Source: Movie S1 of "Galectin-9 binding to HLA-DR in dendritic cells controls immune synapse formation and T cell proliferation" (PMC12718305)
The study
The authors deplete galectin-9 (gal9), a sugar-binding protein, from dendritic cells (DCs) by siRNA or knockout, and test what it does in antigen presentation, in DC contacts with T cells and in T cell activation.

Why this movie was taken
It is the control ("wild-type") condition, to be compared with a companion movie of gal9-knockdown DCs. The DCs are human monocyte-derived cells given non-targeting siRNA and treated with a superantigen (staphylococcal enterotoxin B), then mixed with T cells from the same donor and imaged immediately. DCs are magenta (FarRed CellTrace dye) and T cells green (CFSE dye); both dyes only label the cells and do not report activation. The grey background appears to be transmitted light. Single panel, live wide-field or spinning-disk imaging (the paper names two microscopes, not which one made this movie). The methods state one image every 3 min for 2 h; the file has 39 frames. The caption mentions a yellow timestamp in minutes, but it is not readable in the frames seen. No scale bar is visible.

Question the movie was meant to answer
How do T cells move around and interact with control DCs, and how long does any contact last?

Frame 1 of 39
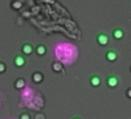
Dendritic cells (DCs) display antigen on MHC class II, and T cells crawl over them, testing those complexes with their T cell receptors. Here the superantigen SEB replaces specific peptide: it clamps MHC II to particular receptor Vβ chains, so a sizeable fraction of T cells could respond whatever their peptide specificity. In other systems, a triggered T cell raises its calcium, stops crawling and tightens LFA-1–ICAM-1 adhesion into a synapse lasting minutes to hours. These control DCs should retain galectin-9, which can crosslink surface glycoproteins, so the movie sets the baseline for how T cells find DCs and how long they stay.

The system is still at the search stage. The CFSE-labelled T cells clearly in view are compact, round and separate, with none clearly touching a labelled DC, as expected of cells just mixed and not yet polarised for crawling. One FarRed-labelled DC is large and rounded; another is irregular, probably more spread. Small cells with little or no CFSE abut both DCs; they may be poorly labelled lymphocytes, and one image cannot separate adhesion from chance proximity. The large, ruffled, undyed body nearby could be a weakly stained, spread DC or another adherent cell. Neither dye reports activation, so motion and contact duration must provide the evidence.

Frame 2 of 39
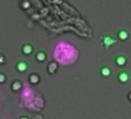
The T cells are still in the search phase, but one is losing its smooth surface: a CFSE-labelled cell well away from either DC goes from nearly round to spiky within one frame, with short points around much of its outline and one longer one. It has no clear front or rear, so blebbing of a stressed or dying cell fits at least as well as actin-driven probing. With no DC beside it, it is not evidence of a synapse.

The other labelled T cells stay round. Those on that same side all shift away from the central DC, by roughly up to one and a half cell diameters, which looks more like weakly attached cells carried by fluid than crawling. Both DCs hold their places, as anchored cells would, although the rounded one appears to turn. The cell beside it, which has little or no CFSE, elongates and shifts along its edge in the same sense. It may be crawling or partly carried by the DC, and adhesion remains unproven.

The undyed body moves in the drift direction with its outline largely kept, so my suggestion that it was adherent now looks doubtful.

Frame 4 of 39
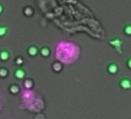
The T cells are now encountering control DCs, but the contacts still look like brief sampling. Two CFSE-labelled cells close in on the rounded DC, and the nearer one comes almost to its surface, then backs off slightly without flattening against it. At the irregular DC, a cell with little or no CFSE arrives at its upper end while its neighbour there pulls away. It sits over the DC's tapering process and looks FarRed-tinted there, so the two overlap. The most persistent candidate contact is the cell beside the rounded DC, whose CFSE is no brighter than background: it rounds up but stays at the rim, about 9 min if frames are 3 min apart. That favours adhesion over chance, though not a signalling synapse.

The spiky T cell becomes a ragged cluster beside the undyed body, with a piece trailing from it, then draws into a pointed mass that keeps its tail. That favours blebbing or fragmentation over probing, although an actin-driven shape change is not excluded. Cells now move in differing directions, so one uniform flow cannot explain everything; local convection, diffusion or weak crawling could all contribute.

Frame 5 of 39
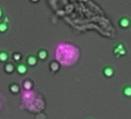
The labelled T cells are still sampling rather than stopping on the control DCs. The CFSE-labelled cell nearest the rounded DC moves further off, still round, and its companion retreats too, so the earlier approach produced no lasting adhesion. They join several lymphocytes in a loose group between the DCs. These cells converge from different directions, against a single flow, but the gaps between them give no evidence of stable T cell–T cell adhesion.

The cells without detectable CFSE hold on better. One stays at the rounded DC's rim, now with a small point on its outer side; another remains over the irregular DC's upper process. Integrin tethering is plausible, but neither flattens into an obvious synapse.

The ragged T cell now appears split into several bright lobes, as expected of blebbing or apoptotic fragmentation. The undyed body glides by about a T cell diameter with its folds unchanged, further evidence of passive drift.

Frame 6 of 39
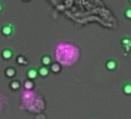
The lymphocytes between the two control DCs are bunching into a tighter group, still without a clear T cell–DC synapse. Three CFSE-labelled T cells shift toward the gap by about half to one and a half cell diameters; two now nearly touch each other, one closes on the cell at the irregular DC's upper end, and none flattens onto a DC. Because they stay round and move in a similar direction, local flow is as likely as crawling.

A small, weakly labelled cell beside them is a better candidate for active motility: it extends a process in its direction of travel, more like a leading pseudopod than a trailing uropod.

The contact at the rounded DC's rim has now lasted about 15 min, and the one on the irregular DC at least 6 min, so tethering looks firmer, though signalling remains unshown.

The lobed T cell now has small pieces strung out beside it, which favours apoptotic fragmentation, though blebbing remains possible.

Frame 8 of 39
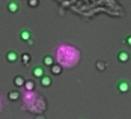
The control DCs are keeping the contacts they have while other lymphocytes sample beside them. The two cells without detectable CFSE stay attached, for about 21 min at the rounded DC's rim and 12 min at the irregular DC's upper end, even as free neighbours are displaced. That strengthens the case for tethering, probably through integrins, but both cells stay round, with no visible synaptic flattening.

Around the irregular DC, one weakly labelled cell moves down beside it and becomes oblong, possibly polarising, while another comes up next to the tethered cell. Among the CFSE-labelled T cells, one retreats from the rounded DC and returns without flattening onto it, and the pair between the DCs separates slightly and keeps shifting. Several cells farther out move inward, so flow remains possible.

The small cell's process swings away from its direction of travel and shortens, which weakens my leading-pseudopod reading; a uropod or a bleb fits as well. The fragmented T cell has mostly left view, so its fate is unresolved.

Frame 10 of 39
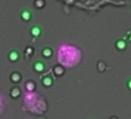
The control DCs hold their two partners without detectable CFSE while nearby T cells keep passing without arresting. The contact at the rounded DC's rim persists, now about 27 min, and the one on the irregular DC reaches about 18 min. Both DCs creep the same way by the same small amount, as stage drift would make them, so the rim cell's small shift says little about adhesion. Staying put while neighbours leave is the better evidence, and neither cell flattens into a visible synapse. The CFSE-labelled T cell beside the rounded DC slides past with a gap, and the cell that had come up to the irregular DC's tethered cell leaves.

Thin, branching strands now lie between the rim-tethered cell and a CFSE-labelled T cell. They could be a DC process or membrane tether, but they appear abruptly in one frame, so drifting debris is equally possible.

The small unlabelled cell advances, then nearly stops, its process now behind it, which favours a uropod. A CFSE-labelled T cell also has a small appendage at its rear, either a uropod or an attached fragment. Both cells may be crawling.

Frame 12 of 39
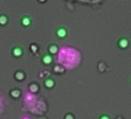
The control DC is now collecting T cells: a CFSE-labelled cell reaches the rounded DC's flank and appears to touch it, while a brighter one moves in close behind, against its neighbour. Both stay round, so this is early contact or sampling, not evident synapse formation. A third, which no longer shows its rear appendage, travels more than a cell diameter per frame toward the DC's upper side; drift could still contribute.

The rim cell remains in place at about 33 min but turns abruptly from round to elongated and two-lobed along the DC. It could be spreading on the DC or blebbing under stress. The irregular DC's partner, at about 24 min, slips off the DC's upper process onto its side by nearly half a cell diameter, still touching. It loses its FarRed tint as it does so: the tint came from overlap rather than dye taken up, and the tether allows movement.

The strands contract into beaded, weakly FarRed-positive pieces, favouring a DC-derived process or membrane fragment over unrelated debris. The small cell's process swings ahead of it again, weakening my uropod reading; passive tumbling is possible.

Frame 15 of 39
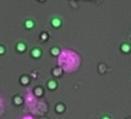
The rounded DC keeps one of its new T cell visitors and loses the others, so contact is selective rather than a general accumulation. The less bright CFSE-labelled cell stays at its flank for about 9 min. It shifts along the edge by up to about half its own diameter but is never farther from the DC than when it first touched. That is a mobile adhesion, and the cell stays too round for an evident synapse. Its brighter companion leaves at once, and the cell above the DC turns away, briefly showing a rear appendage again, as a uropod or attached fragment would.

The rim cell regains a compact shape within about 6–9 min and remains attached at about 42 min. Reversible deformation now looks likelier than progressive blebbing or stable spreading. The irregular DC's partner, at about 33 min, slides down its edge without detaching.

The FarRed-positive pieces compact further and drift off toward the irregular DC, so they are probably a detached fragment, not a live tether. The small cell's process mostly trails its upward path, then disappears, which again fits a uropod without excluding tumbling.

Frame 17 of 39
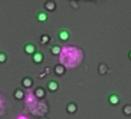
The rounded DC shifts by about a third of a T cell diameter while the irregular DC does not, giving a small test of its contacts. The rim cell goes the same general way and stays attached at about 48 min, as a tethered cell should. The CFSE-labelled T cell at its flank moves along the edge by about half a diameter and part of the way back, without moving off the DC. That favours a mobile adhesion over repeated leaving and returning, though it is not arrest at a fixed point.

The irregular DC is gathering weakly labelled cells: beside its long-held partner, now at about 39 min, a second reaches its upper tip and a third closes in on the opposite side. All remain round, so accumulation does not yet mean synapse formation.

A bright CFSE-labelled T cell approaches the rounded DC from above, its small appendage briefly trailing, which fits a uropod and active crawling. Two others come together between the DCs, a possible T cell–T cell contact.

The FarRed-positive pieces reopen into a branched strand, so their earlier compaction was probably folding or tumbling of a loose, flexible fragment rather than contraction.

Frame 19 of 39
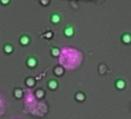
The rounded DC keeps its CFSE-labelled flank T cell: the cell holds its place on the edge as the DC settles slightly, moving with it. The irregular DC does not make that move, so this is firmer evidence of adhesion than before. A thin projection is now clear on the side facing away from the DC. It may be a uropod on a cell polarised toward the DC, but a membrane tether is possible, and the cell body has not flattened.

A brighter T cell dips almost to the DC's top and backs off within about 6 min, its small point now facing the way it travels, which weakens my uropod reading. The T cell pair between the DCs separates, so that contact was brief.

The rim cell reaches about 54 min, the irregular DC's partner about 45, and that DC's two newer neighbours linger. The small undyed cell moves off with a longer trailing process, again fitting a uropod. The FarRed-positive strand swings around freely, supporting a loose fragment.

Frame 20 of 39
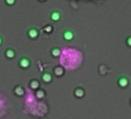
The control DCs keep their attached cells while free T cells keep moving around them. The CFSE-labelled T cell stays at the rounded DC's flank, but the projection on its far side is no longer visible, so it was a transient protrusion or tether rather than evidence of lasting polarity. Its body is still round, which fits adhesion without an evident mature synapse. The rim cell holds at about 57 min and the irregular DC's partner at about 48.

The irregular DC's upper neighbour shifts around its tip toward that partner, perhaps rolling or crawling on a loose attachment, while the cell opposite becomes slightly oblong and stays close. A free CFSE-labelled T cell moves about one cell diameter toward this group, and the bright T cell above the rounded DC turns back toward it, round again and still separated by a gap.

The small undyed cell now moves sideways to its process, which weakens the uropod reading and leaves drift possible.

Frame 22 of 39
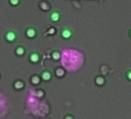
The irregular DC sheds its newer visitors but keeps its long-held partner: the two weakly labelled neighbours move off its upper end within one frame, so their gathering was transient. Most free cells shift the same way in that frame, so fluid may have carried them off, which makes the partner's staying, now about 54 min, the more telling. The partner now looks less round, and a pale, weakly FarRed-positive lobe joins it to the DC. The DC may be extending membrane onto it, or the partner may be spreading on the DC. That would be the first sign of a wider contact area here, although overlap in depth is possible.

The rounded DC and its rim cell, at about 63 min, shift only as much as the irregular DC does, which is stage drift and no test of adhesion. The CFSE-labelled flank T cell stays beside it but slips down its edge, so adhesion still permits movement. The bright T cell above backs off without touching, so its return led nowhere.

Two T cells farther off meet and part within a frame. Another travels over a cell diameter per frame to a faint, undyed cell, by crawling or drift. The small undyed cell's process trails again, and the FarRed-positive strand floats toward the flank T cell, folding and reopening.

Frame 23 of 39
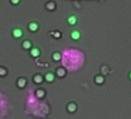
The control DCs hold their partners while free T cells are swept along, which tests adhesion against fluid movement. Most free lymphocytes shift the same general way, by about a third to nearly two cell diameters, which points to flow more than independent crawling. The rounded DC shifts only slightly, and its rim cell, at about 66 min, and its CFSE-labelled flank T cell move with it. Holding position while free cells move past supports real tethering, probably by integrins, although both stay round.

The irregular DC's partner also holds, at about 57 min, but is round again, and the pale lobe joining it to the DC is gone. My suggestion of a widening contact therefore looks wrong; it was a brief deformation or overlap.

The T cell beside the faint undyed cell barely moves, so it may be adhering there. Two CFSE-labelled T cells now touch between the DCs, and the FarRed-positive strand unfolds near one of them, away from the flank T cell. The small undyed cell travels with the others, process trailing, so drag could explain that posture without a uropod.

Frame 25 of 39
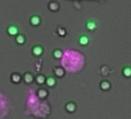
The rounded DC keeps both its partners, though the attachment of the CFSE-labelled flank T cell is mobile: it dips slightly, then moves up the DC's edge while the DC settles the other way, ending up in contact. This looks like rolling or crawling on a loose adhesion rather than arrest at a fixed synapse. The rim cell reaches about 72 min, now with a small outward point, and the irregular DC's partner about 63, shifting slightly while still touching. Neither flattens.

Free T cells keep changing company. One leaves its neighbour within a frame and joins another. The T cell beside the faint undyed cell parts from it, so my suggestion that it was adhering there now looks wrong. Two bright T cells above the rounded DC move off sideways by over a cell diameter, while weakly labelled cells line up above the irregular DC without binding it. These differing paths argue against one uniform flow.

The small undyed cell's process shortens to a stub, by retraction or tilting out of view.

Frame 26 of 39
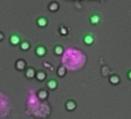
The rounded DC shifts slightly and turns, and both its partners stay with it. The CFSE-labelled flank T cell moves up the edge by about the angle the DC turns, roughly 10°, so the DC has probably carried it. A thin line shows between them, but their spacing stays within the range of earlier contact frames. The rim cell follows the DC's shift, at about 75 min, and turns from round to oval along the DC's edge. This could be the start of spreading on the DC, but the same cell rounded up again after its earlier deformation, so one frame is not evidence of a synapse. The irregular DC's partner stays put at about 66 min, still round.

Most free cells shift toward the same side, by about a third to one and a half diameters, so flow probably dominates here. Two CFSE-labelled T cells travel together, either attached or carried alike, while another parts from its row above the irregular DC. The FarRed-positive strand, folded into a short rod, drifts toward the rim cell.

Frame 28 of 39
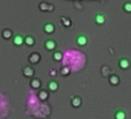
The rim cell on the rounded DC changes shape and pushes against its host. It stretches into a two-lobed form pointing toward the DC, then gathers into a compact cell that partly overlaps the DC's edge, about a third of a cell diameter closer to the DC's centre than before. Active crawling onto or under the DC would fit, though rolling or a bleb overlapping in depth could look similar. It also shifts a little along the DC's underside, but by no more than the DC itself turns. The contact reaches about 81 min, and the cell's rounding makes the spreading I suggested at frame 26 another transient shape change.

The CFSE-labelled flank T cell moves back down the edge by about the angle the DC turns, again probably carried with it, its spacing unchanged. The irregular DC's partner holds, at about 72 min, as another weakly labelled cell nears that DC's upper tip. A bright T cell hovers over the rounded DC without clearly touching it.

The small undyed cell's process lengthens again, now mostly ahead of its path, which argues against a uropod.

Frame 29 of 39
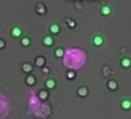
The rounded DC's longest-held partner changes place. The rim cell moves nearly one cell diameter along the DC's underside while the DC's surface pattern hardly turns, so it has travelled over the DC, by crawling or rolling, at about 84 min. It ends compact and round just beneath the DC, no farther from it than in most earlier frames, so it gives no sign of detaching, although a round cell may touch through only a small tether. Its sharper, brighter centre may be rounding up or a change of focus.

The CFSE-labelled flank T cell moves up with the DC, slightly farther than it, and stays close against its edge, still a mobile contact. The irregular DC's partner holds at about 75 min, while the weakly labelled cell nearing that DC's tip turns away, another brief approach.

The bright T cell over the rounded DC appears to leave by nearly two diameters. Free cells scatter in differing directions, against one uniform flow.

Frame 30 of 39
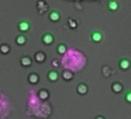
The rounded DC turns by roughly 20° within one frame, and both its partners turn the same way with it. The CFSE-labelled flank T cell goes through about the same angle and stays beside the same bright corner of the DC, which now forms a peak next to it. Its move up the edge, over half a diameter, is therefore mostly the DC carrying an attached cell rather than a slide, and is firmer evidence of adhesion than mere closeness. It does not show signalling.

The rim cell turns about half as far and now lies against the DC as an oval, about 87 min into the association. The shape may be brief spreading, but a change of focus or overlap could also explain it, and earlier deformations reversed.

The irregular DC's partner does not move, at about 78 min, while most free cells shift the same general way by differing amounts, further support for tethering. The FarRed-positive fragment drifts close to the rounded DC and partly unfolds, with no visible reattachment.

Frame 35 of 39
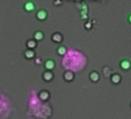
The rounded DC settles: the small jumps it made between earlier frames largely stop, and both its partners steady with it. Probably it is now more firmly anchored. The CFSE-labelled flank T cell stays beside the same surface peak for about 15 min, and its slight final dip follows the DC's slow turn back. The peak lasts too, so a passing ruffle looks less likely than a stable DC protrusion at the contact, though the T cell stays round with no evident synapse. The rim cell rounds up and holds at about 102 min, and the irregular DC's partner at about 93.

Sampling continues. Another CFSE-labelled T cell nears the rounded DC and backs off without clearly touching. An undyed cell becomes two-lobed, then oval, brushes the flank T cell and moves on, perhaps crawling.

Away from the DCs, a round CFSE-labelled T cell reaches a faint undyed body, grows a point, then within about 6 min becomes a ragged, granular strand. Death by fragmentation is likely, but stretching or entanglement with debris remains possible. The FarRed-positive fragment drifts off without reattaching.

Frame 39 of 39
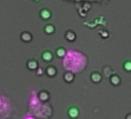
The control DCs end the movie still holding their partners, while free T cells keep sampling and leaving. The rim cell stays on the rounded DC to about 114 min and the irregular DC's partner reaches about 105, both round. The CFSE-labelled flank T cell, at contact distance from this DC for about 81 min, stays by the surface peak. Its last small move along the edge follows the DC's slow turn, with no widening of the gap, so the contact is not visibly thinning.

A brighter T cell moves up, touches the flank cell for one frame and backs off. A weakly labelled cell does the same at the rim cell, so neither bound cell recruits a lasting neighbour. The CFSE-positive strand thins, branches and swings freely, further favouring remains of a dead cell.

Overall, control DCs sustain a few long contacts, some of which shift place, probably integrin-based, amid many brief ones. The two longest involve cells with little or no detectable CFSE that may not be T cells, and no synapse or activation is shown.

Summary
DCs display MHC class II, here bridged to T cell receptors by SEB, and T cells sample them by touch before adhering or leaving. In the first 10 min, the CFSE-labelled T cells were mostly round and separate; two then neared the rounded DC and withdrew. Two cells with little or no CFSE above background held on much longer: one at the rounded DC's rim from the start to 114 min, and one on the irregular DC from about 9 min to the end. A CFSE-labelled T cell reached the rounded DC's flank at about 33 min and was at contact distance in every later frame, while most visitors left within one or a few frames.

Both DCs and the faint undyed body creep together by about one T cell diameter over the movie, which is stage drift. The rounded DC also rocks and turns on its own until about frame 30, then steadies together with its two partners. Free cells step by just over half a cell diameter per frame with little persistence and a slight shared bias. Diffusion of unattached cells plus gentle flow would give steps of this order, so crawling is not shown. Bound cells step about 0.1–0.35 diameter, which is the main evidence for tethering.

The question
This movie answers it partly. Labelled T cells mostly wander as round cells, probably by diffusion and flow or weak crawling, and most visits to control DCs are brief (frames 4–5, 12–15). One CFSE-labelled T cell kept a contact of at least about 81 min (frames 12–39). Two cells without clear CFSE stayed about 105–114 min (compare frames 8, 19, 26 and 39). All three outlast the movie, so their durations are minimum estimates, and the two longest may not be T cells. In the companion knockdown movie, the central DC's longest contacts last only about five frames, but one field per condition cannot assign that to galectin-9. Three-minute sampling misses short contacts and separations, few DCs are visible, and synapses and activation are not shown.

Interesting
1. Long contacts shift place, but not all of that is the T cell moving. At frame 30 the rounded DC turns by about 20° and carries the flank T cell through the same angle, beside the same bright corner, where it remains. Its earlier sliding (frames 12–25) and the rim cell's move of about one diameter over the DC (frames 28–30) are real. They could be a mobile "kinapse", which can sustain long T cell contacts without a stable synapse in other systems [PMC5775504], or rolling on a loose tether. I have moderate confidence in the movements and little in the mechanism. Faster 3D imaging with actin and calcium reporters, with and without LFA-1 blockade, would test it.

2. A branched, weakly FarRed-positive strand appears near the rim cell by frame 10, then folds, drifts and persists, compacted, to frame 39. It is probably a detached DC membrane fragment, which could carry MHC II–SEB to T cells. Dying monocytes can also shed beaded strings of membrane [PMC4490561], and undyed strands drift in the companion movie, so cell debris is possible. MHC II staining, a death marker and DC-only cultures would help.

3. Two CFSE-labelled cells become ragged away from labelled DCs, one early (frames 2–8) and one late (by frame 35). Death is likely; its cause is unknown. Galectin-9 can kill T cells in other systems [PMC7864927], but similar ragged CFSE-labelled cells, one drawn out into a strand, occur with knockdown DCs too. DC galectin-9 is therefore unlikely to be the only cause, and handling, SEB or light stress is as plausible. Annexin V imaging across control, knockdown and T cell-only cultures would separate these.

